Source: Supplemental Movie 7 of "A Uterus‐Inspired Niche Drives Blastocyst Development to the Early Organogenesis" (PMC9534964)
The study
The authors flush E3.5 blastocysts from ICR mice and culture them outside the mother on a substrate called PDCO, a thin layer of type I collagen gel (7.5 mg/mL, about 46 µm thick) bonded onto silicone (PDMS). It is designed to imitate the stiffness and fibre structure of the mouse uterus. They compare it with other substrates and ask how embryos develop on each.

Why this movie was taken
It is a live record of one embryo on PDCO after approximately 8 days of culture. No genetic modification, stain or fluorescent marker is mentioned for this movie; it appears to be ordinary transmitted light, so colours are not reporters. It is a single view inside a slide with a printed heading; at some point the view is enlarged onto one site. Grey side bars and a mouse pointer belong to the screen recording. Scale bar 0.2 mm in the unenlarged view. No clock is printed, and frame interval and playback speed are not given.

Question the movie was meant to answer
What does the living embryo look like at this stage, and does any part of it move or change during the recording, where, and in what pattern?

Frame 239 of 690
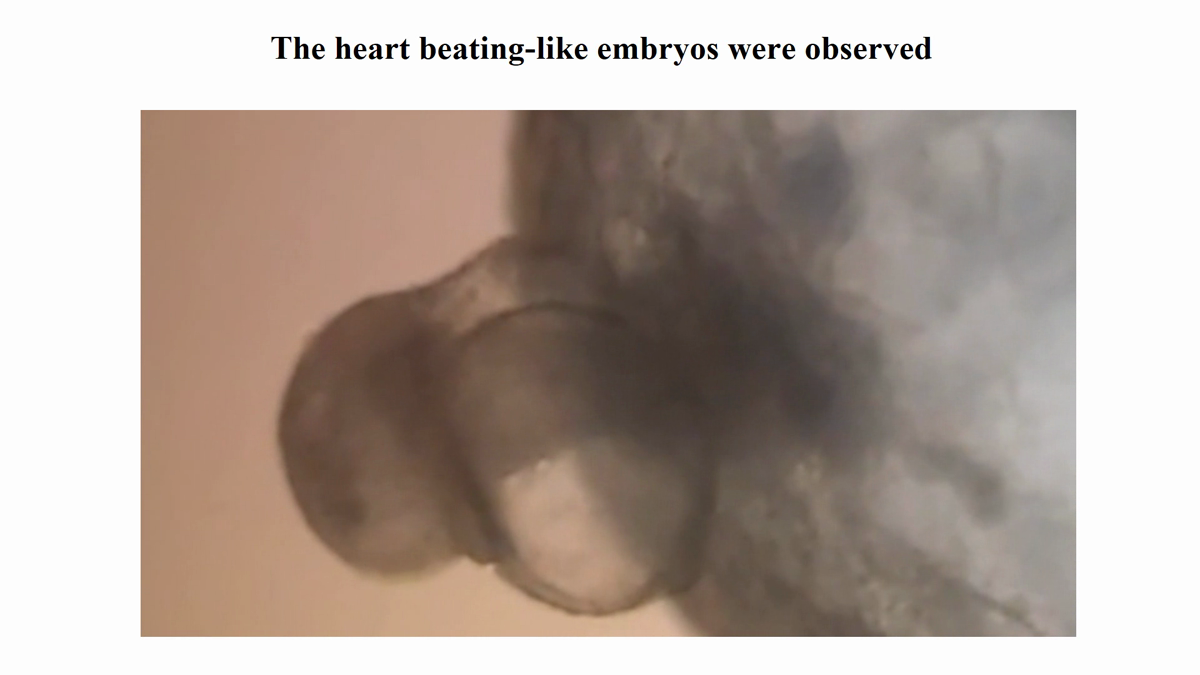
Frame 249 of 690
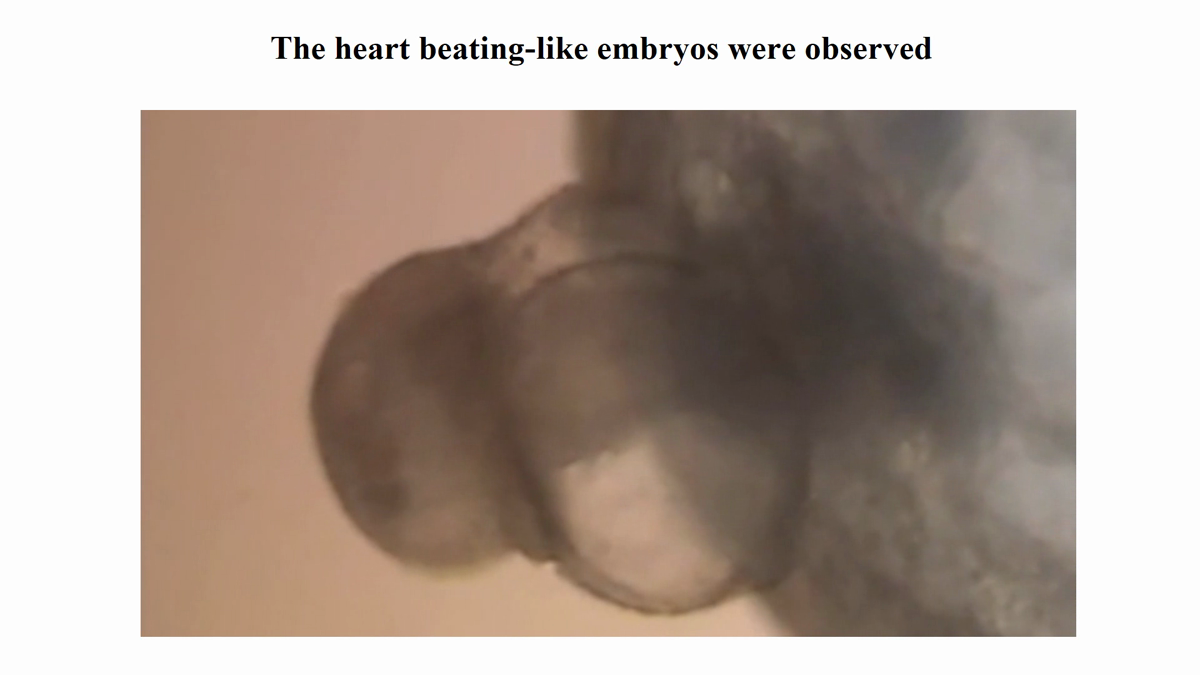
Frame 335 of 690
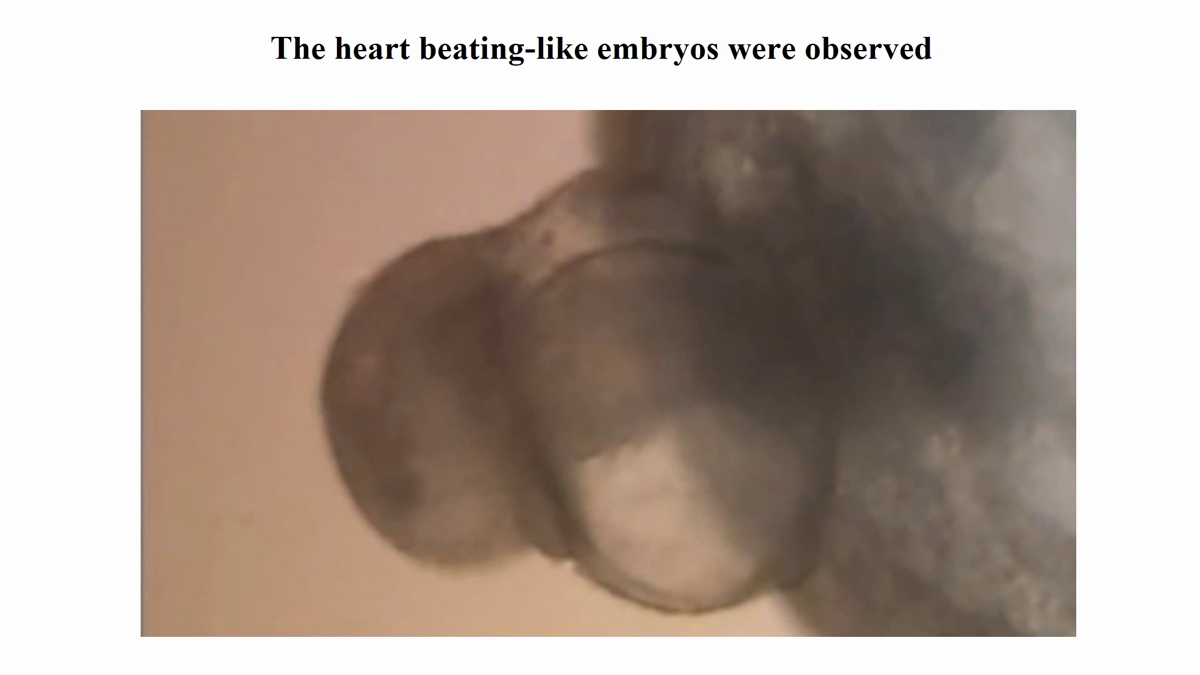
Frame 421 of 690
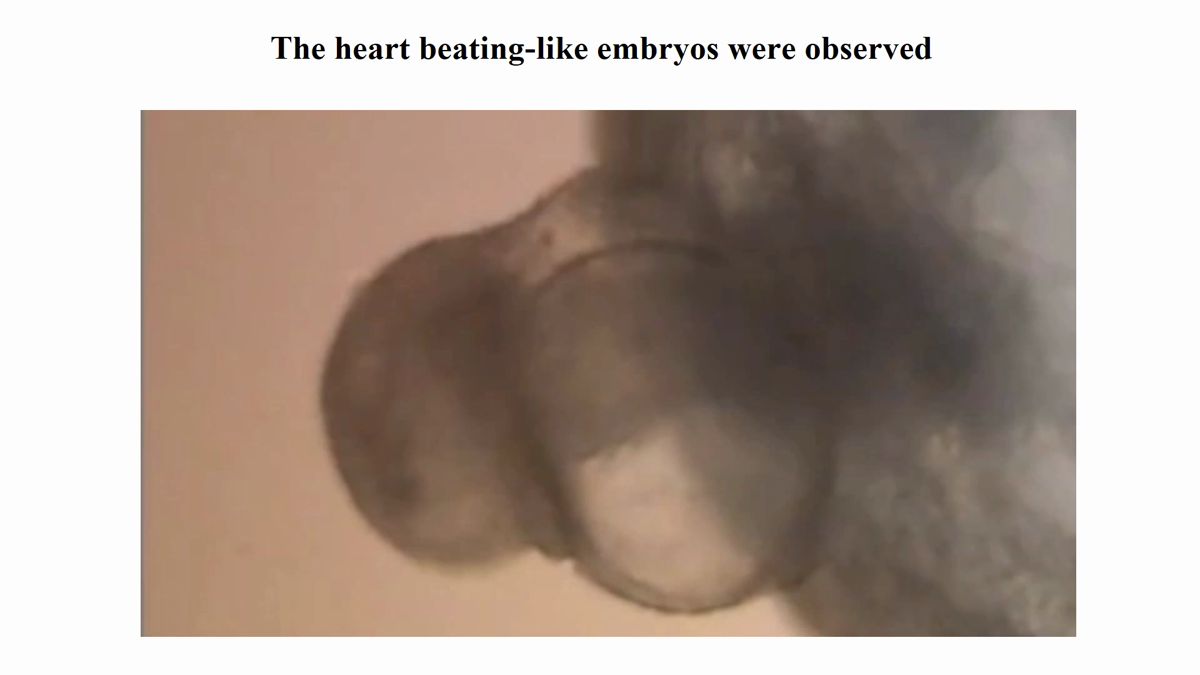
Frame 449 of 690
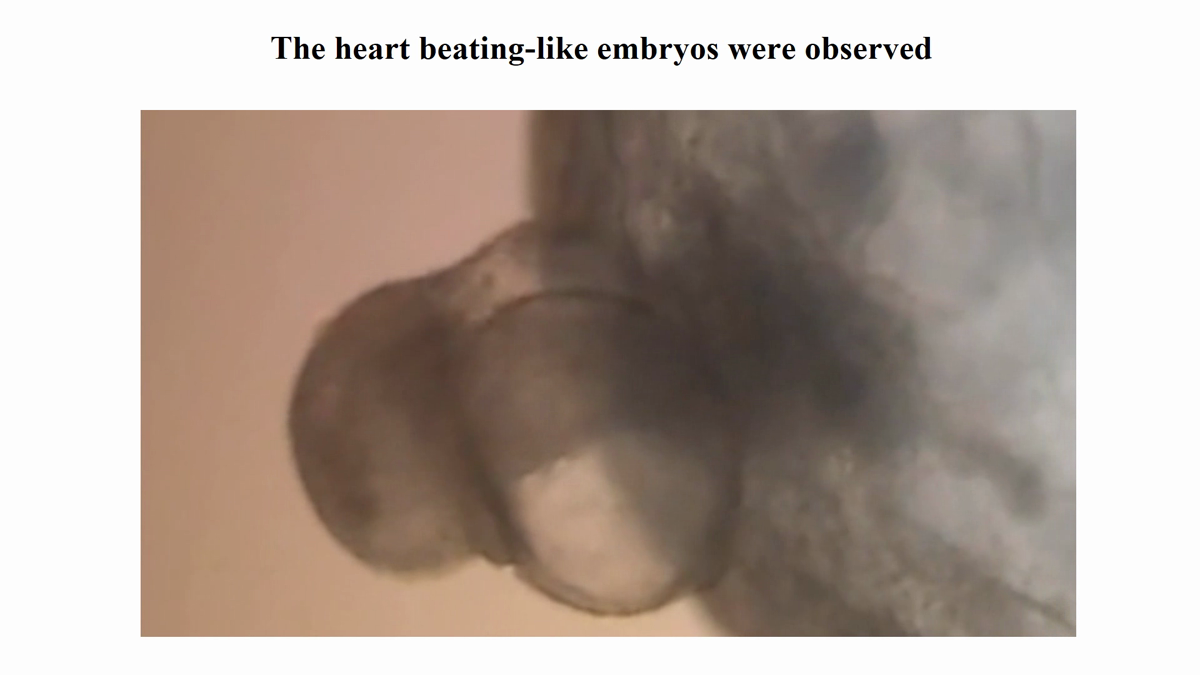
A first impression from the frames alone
The beating cap may be contractile tissue beside or inside a thin-walled fluid cavity, as a heart rudiment sits in a pericardial cavity. Seen: the clear vesicle has a thin, smooth rim. Its darker cap ends in a fairly sharp, finely scalloped lower border, which rises about 13 µm per beat (Note 9). The rim facing the main vesicle stays nearly still and the vesicle's lower edge moves only 1 to 2 µm. The moving border is therefore inside the vesicle's outline, not its outer rim. Established: in normal early mouse embryos the heart tube beats beneath the head folds, within a thin-walled pericardial cavity. Inference: the cap could be a heart-like rudiment facing such a cavity, with the dark lobe as adjoining embryonic tissue, possibly head-like. This differs from a vesicle wall that is itself contractile. A contractile patch within the wall, or a passive fold pulled from behind, could look the same in one projection.

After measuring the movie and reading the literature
Beating cap pulls on a clear blister
In one mouse embryo grown in a dish, a thicker cap on a clear, thin-edged blister shortens by very roughly a tenth at each of about eight beats, which fits heart-like muscle next to a clear space, but the movie cannot show whether the muscle lies inside that space or in its wall.

Tests that would decide the question, sections stained for cardiac and mesothelial markers or a focal series, do not exist for this embryo. What follows rests on one embryo in one movie.

The outgrowth contains a clear vesicle with a thin edge and a darker cap whose lower border is sharp and scalloped. Is the cap heart-like tissue facing a pericardium-like space, or a contractile piece of the vesicle wall?

The beating is real. The border rises about 11-12 µm in all of about eight beats in frames 261-433, every 21.5 frames, and again in both unenlarged segments. No clock is given, so no rate can be stated.

The first reader's geometry is half right. The rim facing the main vesicle is almost still and the lowest edge moves little. But the rim over the cap moves down 4-7 µm and the left rim moves in 7-8 µm in the same beat. The claim that only an inside border moves therefore fails, and it cannot place the tissue in a cavity.

The top rim and lower border approach each other, so the cap shortens in 5 of 5 columns, by 6-11.5%, nearer 8-9% if the border's threshold crossing is used. A rigid shift accounts for much of the outline's motion, but not for the border moving the other way.

Several results weaken this. Motion inside the cap is patchy and converges clearly in only 2 of 6 columns. The cap does not measurably darken. After removing a rigid shift, 11 of 12 outline points lie inward, so a sealed fluid space would need to bulge out of plane. The apparent lengthening of the clear part is partly built into the measurement. I put contractile tissue attached to one side of a thin-walled vesicle at about 75%.

Whether it lies in the wall or faces a separate cavity is unresolved. No wide gap separates cap from rim and no independent inner layer could be resolved, which slightly favours the wall. The dark lobe as head tissue is untested.

The source paper reports the beating and stained other, day-10 embryos, finding cardiac-marker-positive cells around a hollow. Fig S15e shows a positive ball under a thin outer line, compatible with either layout. I found no mention of a pericardium; Fig S9 was not opened. The movies opened show day-2 embryos.

The nearest known result is pericardial effusion with an enlarged heart in cultured mouse embryo models (PMC9439721). If the pericardial reading held, this would be a new instance of a known kind.

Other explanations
(1) Contractile patch within the vesicle wall, or the vesicle itself as a distended heart chamber: about 40%, at least as likely as the pericardial layout. For: rim over the cap moves, cap reaches the rim without a wide gap, outline shrinks in projection, and the paper describes a 'circular hollow or chamber'. Against: nothing decisive; a separate rudiment could give the same sharp border. (2) Passive fold or shadow pulled from tissue behind: about 15%. For: interior motion is patchy. Against: the cap's ends move in opposite directions; the dark mass patch 'upperbg' moves about 2 px. (3) Rocking or out-of-plane turning as the sole cause: about 7%. It is a real component (74% of rim-shift variance) but does not move the cap border the right way. (4) Recording artefact, drift, splice or loop: under 3%. Background brightness is steady, no identical long-lag frames occur, three segments agree. The clear area's diagonal right boundary looks like the main vesicle's outline seen through it (inference).

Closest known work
Nearest opened paper: PMC9439721 (passages, not its figures). ES-cell-derived mouse embryo models have beating hearts at day 8 and, on day 9, enlarged hearts with massive pericardial effusion. Same: a cultured mouse embryo-like structure with a heart beside a swollen fluid space, if the pericardial reading holds. Different: stem-cell origin, roller culture, anatomy identified. PMC9534964 (source, opened): reports the beating and a hollow cardiac-marker ring. PMC9534772 (opened): embryoids with a beating MYH2/GATA4 region below the head; no such vesicle in the passages read. PMC5731822 (opened): normal crescent-to-tube sequence, beating tube by E8.25. PMC5379109 (abstract opening only): second heart field lies in the dorsal pericardial wall. PMC4454777 (abstract opening only): cystic embryoid bodies; beating not addressed there. Left as new: only the motion measurement in one blastocyst-derived embryo, namely cap shortening with the adjoining rim moving too.

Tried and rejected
Rigid rocking as whole cause: rejected. Looped footage: no identical long-lag frames. Separate inner layer from the lower-left double contour: at x 640 the two lines both move about 3-4 px and at y 540 both wall edges shift by about 9 px; no independent layer resolved. Halo between cap and rim: only a faint lighter strip of about 10-15 px inside the top rim, possibly defocus. Darkening of the cap on contraction as a thickening test: averages change by under 1 grey level with mixed sign; did not support thickening. Interior convergence map: clear only in 2 of 6 columns. Radial tracking at right and upper right was noise-limited (S/N mostly under 3).

